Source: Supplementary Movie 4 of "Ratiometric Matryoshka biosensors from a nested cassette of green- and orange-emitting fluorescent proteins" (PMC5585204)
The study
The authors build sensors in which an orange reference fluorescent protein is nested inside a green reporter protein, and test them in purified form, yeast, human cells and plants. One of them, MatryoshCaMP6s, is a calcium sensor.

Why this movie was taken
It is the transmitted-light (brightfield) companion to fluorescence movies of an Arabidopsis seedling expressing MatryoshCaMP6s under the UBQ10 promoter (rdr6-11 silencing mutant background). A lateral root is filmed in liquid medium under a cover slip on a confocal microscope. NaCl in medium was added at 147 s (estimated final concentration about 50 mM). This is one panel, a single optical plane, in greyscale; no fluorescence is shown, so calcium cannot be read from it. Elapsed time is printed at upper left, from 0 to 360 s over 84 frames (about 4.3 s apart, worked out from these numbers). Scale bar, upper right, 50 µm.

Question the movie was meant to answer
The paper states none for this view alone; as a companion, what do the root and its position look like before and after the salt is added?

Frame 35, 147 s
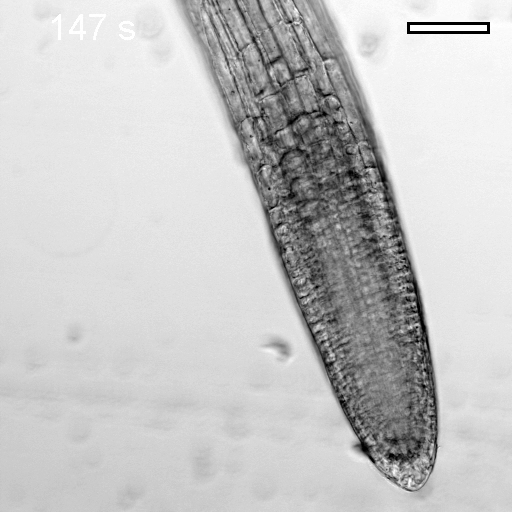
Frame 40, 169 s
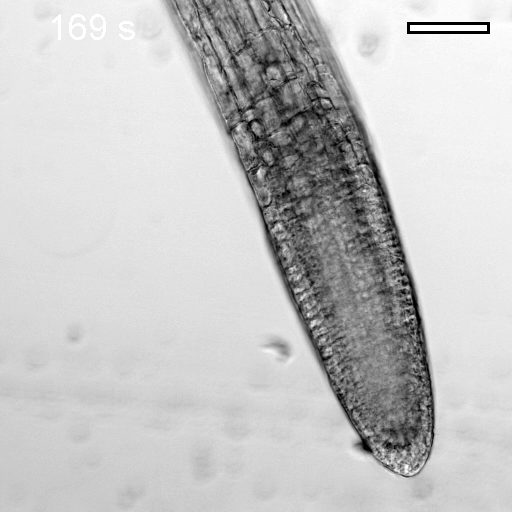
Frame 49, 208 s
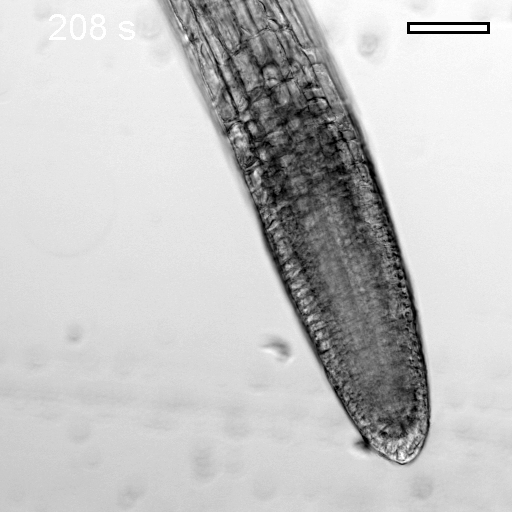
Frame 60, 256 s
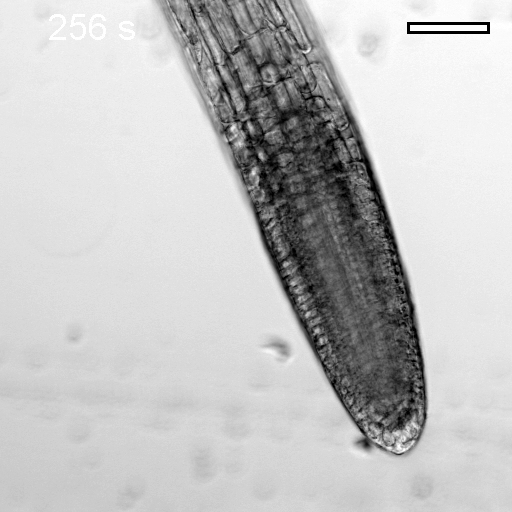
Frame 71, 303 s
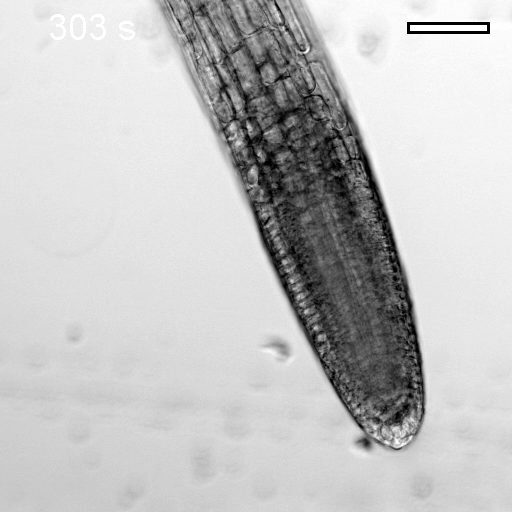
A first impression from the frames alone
A refractile pocket appears in single outer cells within about one frame of salt addition and stays to the end. Seen: by frame 36 (151 s) a small bright, sharply edged body stands out at the end of an outer cell on this flank. It was not evident in frames 34-35. More rounded bright bodies join it by frames 38-40, and a bright body in about the same cell remains in frame 84. Inference: this could be the earliest retreat of a protoplast from its wall, well before the clear plasmolysis noted at 256 s on the other flank. If so, some outer cells lose turgor within seconds, before most of the organ has shortened. Alternative: the root pivots in the same frames and could bring another plane into focus.

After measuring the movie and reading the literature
Salt pulls some root cells from their walls
In one root, within 9 to 25 seconds of adding salt, the living contents of outer cells pull away from their end walls at three junctions, and the bright spot seen in the movie is the end of one such cell body rather than the gap beside it.

First, what could not be tested: there is one root, no medium-only or sorbitol control, no membrane marker, and the fluorescence is a z-average. The cause of what follows is therefore inferred.

The bright body is real. It lies at the shootward end of one outer cell on the left flank, is visible in frame 35 (147 s) and strong in frame 36. Its contrast was 1.23 +/- 0.05 before salt and reads 1.61, 1.81 and 2.03 in frames 35 to 37. Later increases are mostly darkening around it.

The root moves in the same frames. A particle in the medium stays put and equally sharp, and a granule in the same cell stays in focus through frame 37, though its contrast falls afterwards. Refocusing may add to the first frames but does not explain gaps on both flanks.

The fluorescence channels show what the pocket is. In 15 of 15 frames in green, and 15 of 15 in orange, the pocket is dimmer than the ring around it. It is enclosed by cytoplasm, so it is probably the vacuole-filled end of the protoplast, and not the space left behind. The dark folds of that space lie beside it.

Gaps appear in both channels at three of seven strongly outlined outer-cell junctions: from frame 37 on the right flank, 38 at a higher left junction, and 41 at the pocket's own junction. Rounded ends seen later in brightfield fit convex plasmolysis.

Three results limit this. At the pocket junction no gap is measurable in frames 36-39, so the earliest brightening is not proven to be retraction. The gap measure fades after frame 60 at two junctions, so gap persistence is not established, although the bright body remains. The blind census has dips of similar depth before salt elsewhere on the left flank.

The first reader's interpretation is thus partly right: some outer cells detach soon after salt, and only about 19% of tip displacement had occurred by frame 36. The other flank, however, detaches at 156 s, not 256 s.

Enlarged, Fig. 3d prints the breaks at 186 s, absent at t0, without comment; Supplementary Fig. 7 shows only pre-salt images. The nearest work opened, PMC4844282, describes the same kind of retraction. What is left as new is its timing beside a calcium record. In one of one cell the optical change leads calcium by 9-13 s, but confirmed detachment follows calcium, so I give that reading little weight. Fast single-plane membrane imaging with sorbitol and medium-only controls would decide.

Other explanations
1. A new plane brought in as the root pivots. For: patch moves about 5 px by frame 36 and granule contrast falls after frame 37. Against: medium particle unchanged, granule in focus at onset, body persists after fast motion ends, gaps in z-averages on both flanks. About 0.12 as the whole explanation; about 0.3 that it contributes to frames 35-36.
2. The pocket is the empty wall-protoplast gap. Against: enclosed by cytoplasm in 15 of 15 frames in each channel, dark gap beside it. About 0.05.
3. Crumpling by flow or shortening without turgor loss. For: folds coincide with tip movement; no medium-only control. Against: cytoplasm-free gaps and rounded ends. About 0.1.
4. Calcium brightness mistaken for structure. Against: brightfield is transmitted light, and orange reference shows the gaps too. About 0.02.
5. Cell rupture. Against: the pocket cell raises green signal 2.6-fold by frame 41 and keeps its rim to frame 60. Later fate unknown. About 0.03.

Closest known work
Nearest: PMC4844282, Plasmolysis: Loss of Turgor and Beyond (opened by passages). Same: vacuole-driven retraction with rounded convex ends in Arabidopsis. Differs: cytoskeleton study; no calcium readout or frame timing in the passages read. Left as new: only the timing and location in this root beside a calcium record.
PMC5585204 (source, opened by passages): same recording; prints but does not describe the gaps.
PMC9871814, dual-flow RootChip (opened by passages): NaCl and PEG calcium signals within 180 s; search terms returned nothing on plasmolysis or shrinkage.
PMC9960406 (opened by passages): 50-150 mM NaCl, root pH changes in 1-2 min; none on plasmolysis found.
PMC12915607 (opened by passages): stiffness change over hours of sorbitol.
PMC6969899 (opened; only reference-list hits): osmotic shock and root cell shape, from abstract.
PMC5853952 (abstract only): plasmolysis in hypocotyls.

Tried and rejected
Upper-cell granule tracking jumped to another feature at frame 36 and is not used. First tip measurement was corrupted by overlay text; a check replaces it. Strip-averaged calcium trace of the pocket cell had a drifting baseline; the moving region gave the same order. The blind gap census found the three junctions but has pre-salt dips just as low elsewhere on the left flank and loses two gaps after frame 60, so an earlier claim that gaps persist to the end is dropped. Focus change as sole cause was rejected.

